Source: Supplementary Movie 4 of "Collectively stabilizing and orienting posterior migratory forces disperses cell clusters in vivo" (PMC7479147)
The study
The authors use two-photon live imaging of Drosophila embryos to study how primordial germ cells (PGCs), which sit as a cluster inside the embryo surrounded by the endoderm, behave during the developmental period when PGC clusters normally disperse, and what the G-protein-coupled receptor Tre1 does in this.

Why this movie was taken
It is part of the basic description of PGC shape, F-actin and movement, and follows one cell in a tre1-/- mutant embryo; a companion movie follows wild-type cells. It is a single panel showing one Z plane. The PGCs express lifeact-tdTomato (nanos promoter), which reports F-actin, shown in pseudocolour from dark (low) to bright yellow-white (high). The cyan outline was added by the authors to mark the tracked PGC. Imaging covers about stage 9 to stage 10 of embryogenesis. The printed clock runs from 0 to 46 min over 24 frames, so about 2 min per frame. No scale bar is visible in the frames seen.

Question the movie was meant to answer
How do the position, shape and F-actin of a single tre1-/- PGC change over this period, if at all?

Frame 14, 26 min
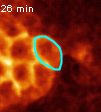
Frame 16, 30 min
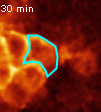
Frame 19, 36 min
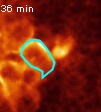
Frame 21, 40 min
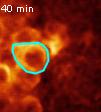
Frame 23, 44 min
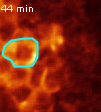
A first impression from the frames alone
A compact Lifeact-rich body outside the cluster may be the tail of a PGC that is outside the cluster and polarised outward despite lacking Tre1. Seen: a faint patch beyond the tracked cell at 24 min brightens, becomes triangular at 28 min, abuts the tracked cell at 32-34 min, and is a compact blob at 36-40 min, as bright as the strongest cortex in the field. It fragments at 42-44 min. At 30-34 min a dim, rounded, PGC-sized profile lies further out, and at 34-40 min faint arms or a halo extend outward from the blob. Established: nanos-driven Lifeact marks germ cells, and dispersing wild-type PGCs carry an actin-rich tail behind a dim, rounded front. Inference: the blob (bright, cluster-facing) and the dim outer profile could be one cell with its rear toward the cluster. That would be correct radial polarity without Tre1 in a cell other than the one being followed. Alternatives are a shed tail or fragment, a dying or blebbing PGC, or a PGC skimmed tangentially by this plane.

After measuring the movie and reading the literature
A mutant germ cell leaves briefly, then returns
In one fly embryo lacking the guidance receptor Tre1, one germ cell near the one being followed drifts visibly clear of the cluster for two to three consecutive frames (22-26 min) and then comes back, and the bright lump beside it is more likely a separate small body than that cell's trailing tail.

Limits first: this is one cell in one embryo. No nuclear channel or separate planes are available, the wild-type panel was not measured the same way, and the only other mutant movie covering the right period (Movie 5) shows no outlying cell.

In tre1 mutants germ cells are said to jostle inside the cluster and fail to leave. The first reader noticed a bright actin-rich lump outside the followed cell and suggested it was the tail of another germ cell, polarised outward without Tre1. The lump is real: it climbs from a middling patch at 24 min to the brightest or nearly brightest feature of the plane at 36-40 min, then spreads.

The useful test was Supplementary Movie 1. Its mutant panel is the projection of the same embryo, and Movie 4 registers onto it in all 24 frames. It shows a whole, hollow germ cell further out, partly outside the Movie 4 crop. So the reader was right that a germ cell lies beyond the cluster and that the dim profile belongs to it.

The tail reading is less likely. The lump traces back to a smaller ring beside that cell. The two are apart at 22-24 min, touch at 26-40 min, and diverge in position afterwards, although no dark gap opens between them. The cell's brightest cortex faces the cluster in 4 of 15 frames. Those four fall at 26-34 min, which favours the reader, but the cell is then approaching the cluster and the signal partly overlaps the lump. An isolated mutant cell in Movie 11 also looks bright on different sides over time, and the paper reports frequent reorientation. Fragment, shrinking cell or contorted living cell cannot be told apart here.

The outer cell is the more interesting part. It is off the main cluster in 3 of 24 frames (22, 24, 26 min) at all three thresholds; in the third it touches the lump, so it is alone in two. The linking path is at about background, marginally above it at 24 min. By 28 min it is linked again, and it closes on the followed cell from 62 to 20 pixels by 38 min. A thin or out-of-stack tether is not excluded.

The paper displays this in Movie 1, but I found no description. Fig 1b skips from 14 to 42 min, and the text says cells 'were ultimately unable to separate', which allows a brief excursion. Random motility could produce it; cause is untested. Counting separations and returns in all mutant stacks, using the line's membrane marker, would decide it.

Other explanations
1. Blob is L's sustained cluster-facing tail (first reader), 15%. For: contact at 26-40 min, and bright cortex facing the cluster at 26 and 30-34 min. Against: apart at 22-24 min, later divergence, wandering bright side in the other frames.
2. Fragment shed earlier by L or another PGC, 30%. For: area near wild-type shed tails in Movie 3 (115-163 px; cell bodies 475-860 px; pixel sizes assumed similar), no late hollow centre. Against: traces back to a ring of radius 9-11 px; brightens and spreads later.
3. Small shrinking or dying PGC, 20%. For: ring lost, ragged late shape. Against: no death marker; PMC8052343 says PGCs kept in the gut were resistant to death.
4. Living, contorted PGC partly out of plane, 30%. For: it brightens in the plane at 30-40 min although already visible in the projection. Against: no nucleus-like hollow seen late.
5. Tangential cut of a cluster PGC, about 4%. Against: separate 377 px component at 24 min at threshold 160; but at threshold 140 it is linked to the cluster.
6. Drift, splicing or display artefact, about 1%. Against: constant registration, small fiducial shift.
For the gap itself: a thin or out-of-stack tether is the main rival and is not excluded.

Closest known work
Nearest, opened: PMC7479147 (source), same embryo. Same: random motility and shifting polarity of tre1 PGCs, including isolated transplanted cells that retrace paths. Left as new: one instance of a mutant PGC visibly leaving the cluster and rejoining, shown in Movie 1 but not described in the passages read.
PMC2911388 (opened, passages): tre1/scattershot fixed embryos, few if any PGCs reach the gonads; end-point only.
PMC8052343 (opened, passages): PGC death; PGCs kept in the gut are resistant; bears on the dying-cell rival.
PMC4542285 (abstract only): PGCs that bud off vesicles, other genotype.
PMC13273321 (abstract only): adhesion tunes PGC exit.
Older Kunwar papers cited by the source were not found by search and not read, so earlier reports there are not excluded.

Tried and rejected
Sustained outward polarity of L: cluster-facing in only 4 of 15 frames, though 4 of 5 in 26-34 min. Ring fits for L at 8-12 min were unreliable (overlapping neighbours) and are not used. Ring fits for U after 24 min find no convincing ring, so late size is half-maximum area. Intensities are summed RGB of a pseudocolour map, monotone but not linear, so ranks, paths against background and positions are used. Drift, splicing and tangential-cut explanations thought unlikely. The wild-type panel was not run through the connectivity measure.

